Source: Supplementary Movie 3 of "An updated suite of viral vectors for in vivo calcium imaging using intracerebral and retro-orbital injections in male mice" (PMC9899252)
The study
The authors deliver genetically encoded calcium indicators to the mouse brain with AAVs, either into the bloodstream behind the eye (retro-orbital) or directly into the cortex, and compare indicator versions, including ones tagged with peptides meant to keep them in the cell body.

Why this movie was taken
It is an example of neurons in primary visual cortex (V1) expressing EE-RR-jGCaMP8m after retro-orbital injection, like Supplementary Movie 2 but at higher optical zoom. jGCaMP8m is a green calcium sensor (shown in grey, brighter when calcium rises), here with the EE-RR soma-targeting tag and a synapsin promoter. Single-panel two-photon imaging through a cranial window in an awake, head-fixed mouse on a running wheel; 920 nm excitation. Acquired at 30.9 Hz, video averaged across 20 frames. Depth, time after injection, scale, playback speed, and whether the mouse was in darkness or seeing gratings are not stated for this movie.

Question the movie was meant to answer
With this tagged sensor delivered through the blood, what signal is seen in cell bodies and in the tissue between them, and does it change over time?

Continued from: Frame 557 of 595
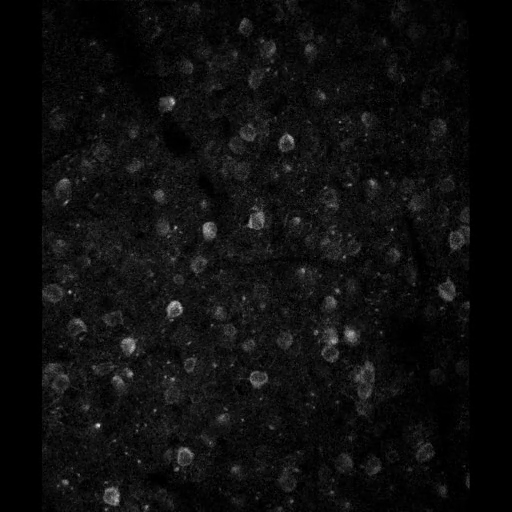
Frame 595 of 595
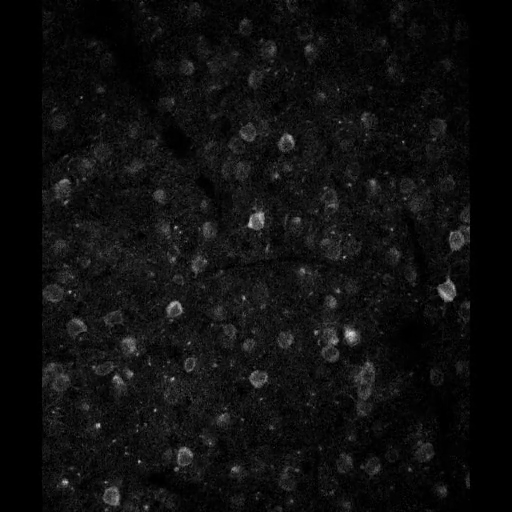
V1 neurons finish the last group event and return to scattered, separate firing. The soma beside the large vessel shadow clears its remaining calcium by about frame 570, while the one higher along the vessel is already dim by 563, after a shorter transient. The filled neuron flares at 563, stays bright at 570 and returns to its usual glow by 576–582; the touching somata beside it barely follow. A soma near the lower edge flares alone at 589 and has mostly faded by 595.

At the end, the angular neuron and a right-edge soma with a short upward process brighten, while vessel shadows and most rings hold their places. Spiking is therefore likelier than drift, and the process is probably a proximal dendrite.

Throughout the movie, somata change repeatedly and mostly with their own timing. The neuropil stays dimmer than the active cells but has risen several times, by up to about a third, during brief shared events. Both findings fit strong but incomplete somatic retention by EE-RR. Without an untagged cell population in the same tissue, the tag's own contribution cannot be measured.

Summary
Neurons of mouse V1 make jGCaMP8m under the synapsin promoter. Spikes admit calcium, which brightens the sensor until pumps and buffers clear it. Most somata stay near baseline as dim rings around dark nuclei, while a few fire at a time. The filled neuron in the central-right cluster flares at frames 113, 209, 449 and about 566, and its ring-shaped neighbours fire separately (313, 329). Several cells sometimes fire together, as around 103, 177 and 549, then recover at different rates. The glow between somata also rises and falls, most clearly near frames 31, 251 and 475.

The brain probably moved in depth from about frame 410. The plane differed most near 416, stayed partly shifted, and returned mostly between 496 and 501. The cell and vessel layout then resembles frame 1 again, so this was reversible displacement, not cell loss.

Neighbouring frames share their noise over about seven frames, and few flares are narrower than that, which points to an overlapping running average rather than separate blocks. If seven frames span the 20 averaged acquisitions (0.65 s), each frame is about 0.1 s and the movie lasts about a minute. Longer events, such as the soma beside the large vessel shadow at 544–556, then outlast both this blur and jGCaMP8m's half-decay in mouse V1 (median 84 ms after visual stimuli [PMC10060165]), suggesting sustained firing.

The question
This movie answers the question partly. It shows clearly that blood-delivered EE-RR-jGCaMP8m labels many V1 somata, mostly with dark nuclei, and that their signals change over time. Single neurons flare and recover beside steadier neighbours (113, 209, 311–333, 563–576), which supports spiking over a general brightness change.

The tissue between somata is dimmer than the bright cells but not silent. Its glow rises by roughly 25–30% near 31, 251 and 475 and by about 15% near 177 and 549. Vessel shadows keep their places in the events at 31, 251, 177 and 549, and somata gain unequally, so residual sensor in neurites is the likeliest source, with out-of-plane light as an alternative. A somatic reading that ignores this background would carry some of it.

It does not show how much the tag helps. In the companion movie of untagged jGCaMP8m (Supplementary Movie 1), fewer cells stand out from a smoother haze, and the haze also rises by up to about 28%, but the field and display may differ, so the comparison is only qualitative. The displaced plane makes slow changes between 410 and 500 ambiguous.

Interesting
1. Neuropil brightens across the field within a few frames (near 31, 251 and 475). In other work V1 neuropil activity is coherent over at least 200 μm [PMC5519560], so a shared drive such as arousal or visual input is possible. Confidence is high for the brightening and moderate for its being neurite calcium. Running, pupil and stimulus records, with a calcium-insensitive red marker, would test it.

2. The soma at the lower end of the large vessel shadow, a soma at the top of the field and a spot left of centre rise together near 103 and 549, with the central spot. The first three correlate at 0.73–0.83 after background subtraction, and remain correlated (0.45–0.64, above time-shifted controls) when the 549 event is left out. They may share input, or may all follow arousal. Confidence is moderate for the co-activity and low for the cause. Longer motion-corrected recordings with behaviour would separate these.

3. Thin processes brighten and fade with nearby somata (113–189, 311–327). They are probably proximal dendrites, where backpropagating spikes could raise calcium despite the tag. Confidence is moderate for their identity and low for the mechanism. Sparse labelling with a red structural marker and fast volumetric imaging would trace them, and somatic current injection would test backpropagation.

